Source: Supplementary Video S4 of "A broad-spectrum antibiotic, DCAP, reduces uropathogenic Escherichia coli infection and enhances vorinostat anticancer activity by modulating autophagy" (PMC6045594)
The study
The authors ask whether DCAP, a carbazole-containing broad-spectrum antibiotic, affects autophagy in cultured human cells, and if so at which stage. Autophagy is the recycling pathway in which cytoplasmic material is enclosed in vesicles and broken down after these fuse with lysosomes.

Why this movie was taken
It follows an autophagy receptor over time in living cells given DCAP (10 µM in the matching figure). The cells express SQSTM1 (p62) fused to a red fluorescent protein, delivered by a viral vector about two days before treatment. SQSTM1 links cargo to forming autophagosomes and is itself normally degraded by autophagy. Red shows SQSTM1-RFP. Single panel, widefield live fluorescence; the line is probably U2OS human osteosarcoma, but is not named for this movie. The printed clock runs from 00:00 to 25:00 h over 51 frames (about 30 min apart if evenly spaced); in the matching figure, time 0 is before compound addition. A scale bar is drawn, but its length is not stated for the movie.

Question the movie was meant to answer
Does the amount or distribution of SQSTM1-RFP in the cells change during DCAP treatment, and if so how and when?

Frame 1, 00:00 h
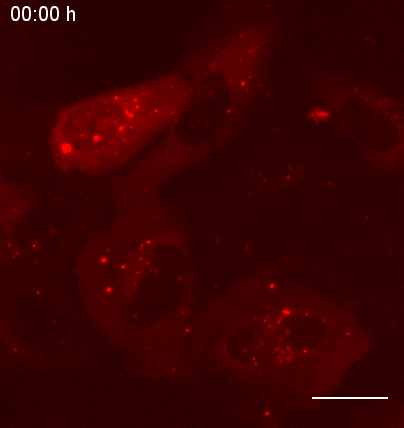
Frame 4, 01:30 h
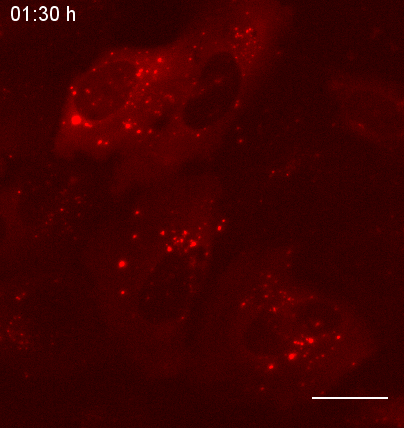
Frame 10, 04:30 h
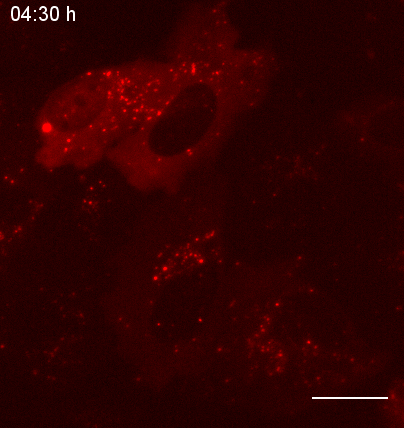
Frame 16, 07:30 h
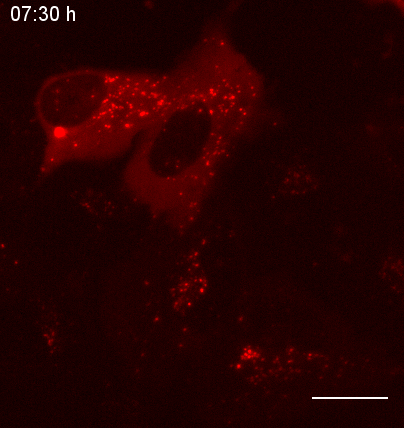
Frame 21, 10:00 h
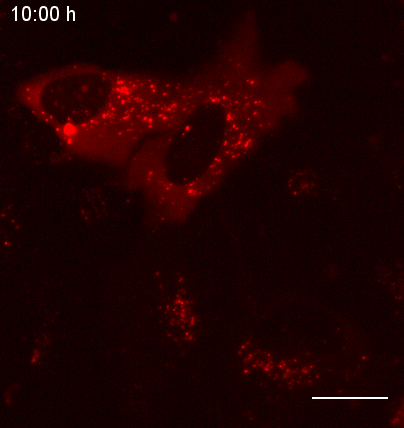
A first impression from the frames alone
One cell's nucleus fills with diffuse SQSTM1 early, then empties within about 1.5 to 2 h. At 00:00 to 01:30 the brightest cell's nucleus is slightly darker than its cytoplasm. From about 02:00 to 06:00 it is about as bright as the cytoplasm and contains darker, nucleolus-like patches, so the signal is probably inside the nucleus and not only above or below it. By 07:00 to 07:30 it is clearly dark, and it stays dark until mitosis. The touching neighbour's nucleus is dark throughout, so an exposure or background change cannot explain it. SQSTM1 is known to shuttle through nuclear import and export signals. A timed switch in shuttling after drug addition, or cytoplasmic retention as puncta build up, would be a response separate from autophagic clearance. Cell shape change is the main alternative.

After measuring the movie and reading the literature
One nucleus slowly loses its diffuse autophagy-receptor signal
In one of two cells that could be measured, the nucleus is already as bright with the autophagy receptor SQSTM1 as the cytoplasm when filming starts and then darkens over about six hours; the cause, including any role of the drug, is untested.

What cannot be tested comes first. The movie is widefield, with no nuclear marker or inert reporter, and the three other movies carry LC3 rather than SQSTM1. The cause of the change is therefore untested.

What is seen concerns 1 of 2 measured cells. In the bright upper-left cell the nucleus-to-cytoplasm ratio was 1.15 at 00:00, dipped to 0.80 by 01:30, returned to 1.18 at 02:30, then fell steadily to 0.48 at 07:30 and 0.37 at 09:00. The absolute nuclear level halved from 04:00 to 09:00 while the cytoplasm brightened. Nucleolus-like holes were deeper than anything in the dark neighbour in 11 of the first 15 frames, and were within its range from frame 17, so I infer that part of the early signal was inside the nucleus.

Several results limit this. The neighbour stayed darker throughout, but its ratio also rose at 02:30-04:00 and fell by 08:30; its absolute nuclear level did not fall in the same way. Its edge was somewhat sharper in three early frames, so some focus drift is possible. The bright cell spread early and contracted during the decline. Shape and optics probably explain part of the ratio change, and may explain the early dip.

The first reading fails on two points. The nucleus does not fill after drug: it is already full in the first frame, labelled in Fig. 2h as before compound. It empties over about six and a half hours, not two.

A drug-driven switch is not supported. In the DMSO row of Fig. 2h, two small bright cells appear at 06:00, at least one with a bright nucleus, and both nuclei are dark at 12:00 (by eye). This suggests, without proving, that such nuclei occur without DCAP. I considered that both cases follow a recent division, but this movie argues against it. Of its two daughters, the one that can be measured had a visibly dark nucleus in the first clear frame (ratio 0.57 or 0.90, depending on reference), and the other cannot be resolved. No sister of the bright cell is in view at the start. Condensation into nuclear dots could account for at most about 40% of the lost signal.

SQSTM1 is known to shuttle between nucleus and cytoplasm (PMC5391493). The text passages read discuss only puncta, though Fig. 2h prints this very cell. What remains is one slow decline in one cell, of low interest. Many cells followed in DMSO and DCAP with a nuclear marker would be needed.

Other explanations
1. DCAP drives net export or cytoplasmic retention (about 15%; untested). For: N/C falls while cytoplasmic puncta build up. Against: one cell; a similar bright-then-dark nucleus in DMSO stills. Nuclei dark from the start neither support nor exclude it.
2. Geometry or focus as the whole cause (about 20%). For: area changes at f1-f6 and f10-f14; the neighbour's ratio also rises and falls; edge sharpness varies. Against: A's absolute nuclear level halves while B's does not, and A's nucleolus-like holes fade.
3. Condensation of diffuse signal into nuclear bodies (about 10% as main cause). For: dot signal over the nucleus rises from about 3k (f9-f16) to 8-27k (f17-f41), and a bright body persists f23-f41. Against: nominally at most about 40% of the roughly 60k diffuse loss; dots were already 5-9k in f1-f4; values are clipped at 255 and may include overlying cytoplasmic dots.
4. Exposure or bleaching alone: unlikely, since cytoplasm brightens as A's nucleus dims.

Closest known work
Nearest opened: PMC5391493 (passages). SQSTM1 shuttles constitutively between nucleus and cytoplasm; blocking export with leptomycin B increases its overlap with nuclear DNA-damage foci. Same: a nuclear pool that is exported. Differs: no DCAP, and no single-cell course of diffuse signal in the passages read. PMC11076808 (passages): vaccinia drives p62 into the nucleus through NLS2 over hours; differs in direction and cause. PMC12751070 (passages): review of p62 nuclear condensates, two NLS and one NES. PMC2820819 (Pankiv 2010) could not be opened. PMC8534064 and PMC4619738 (BAG3 in mitosis) seen only as search openings. Left as new: only the timing of a roughly six-hour decline in one cell.

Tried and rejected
A narrow ring as cytoplasm reference failed at f19-f20, where it dropped to 38-45; replaced by a broader cell-body reference. That reference can include dim cell edge, which inflates the left daughter's first ratio (0.90 versus 0.57), so I no longer use it as evidence of slow post-mitotic clearance. The scan for a dark nucleus in the right daughter chose discs at the cell edge and is inconclusive. The statement that focus is fully stable was withdrawn. The area measure is approximate and may include parts of the neighbour. Fig. 2h was viewed, not measured.

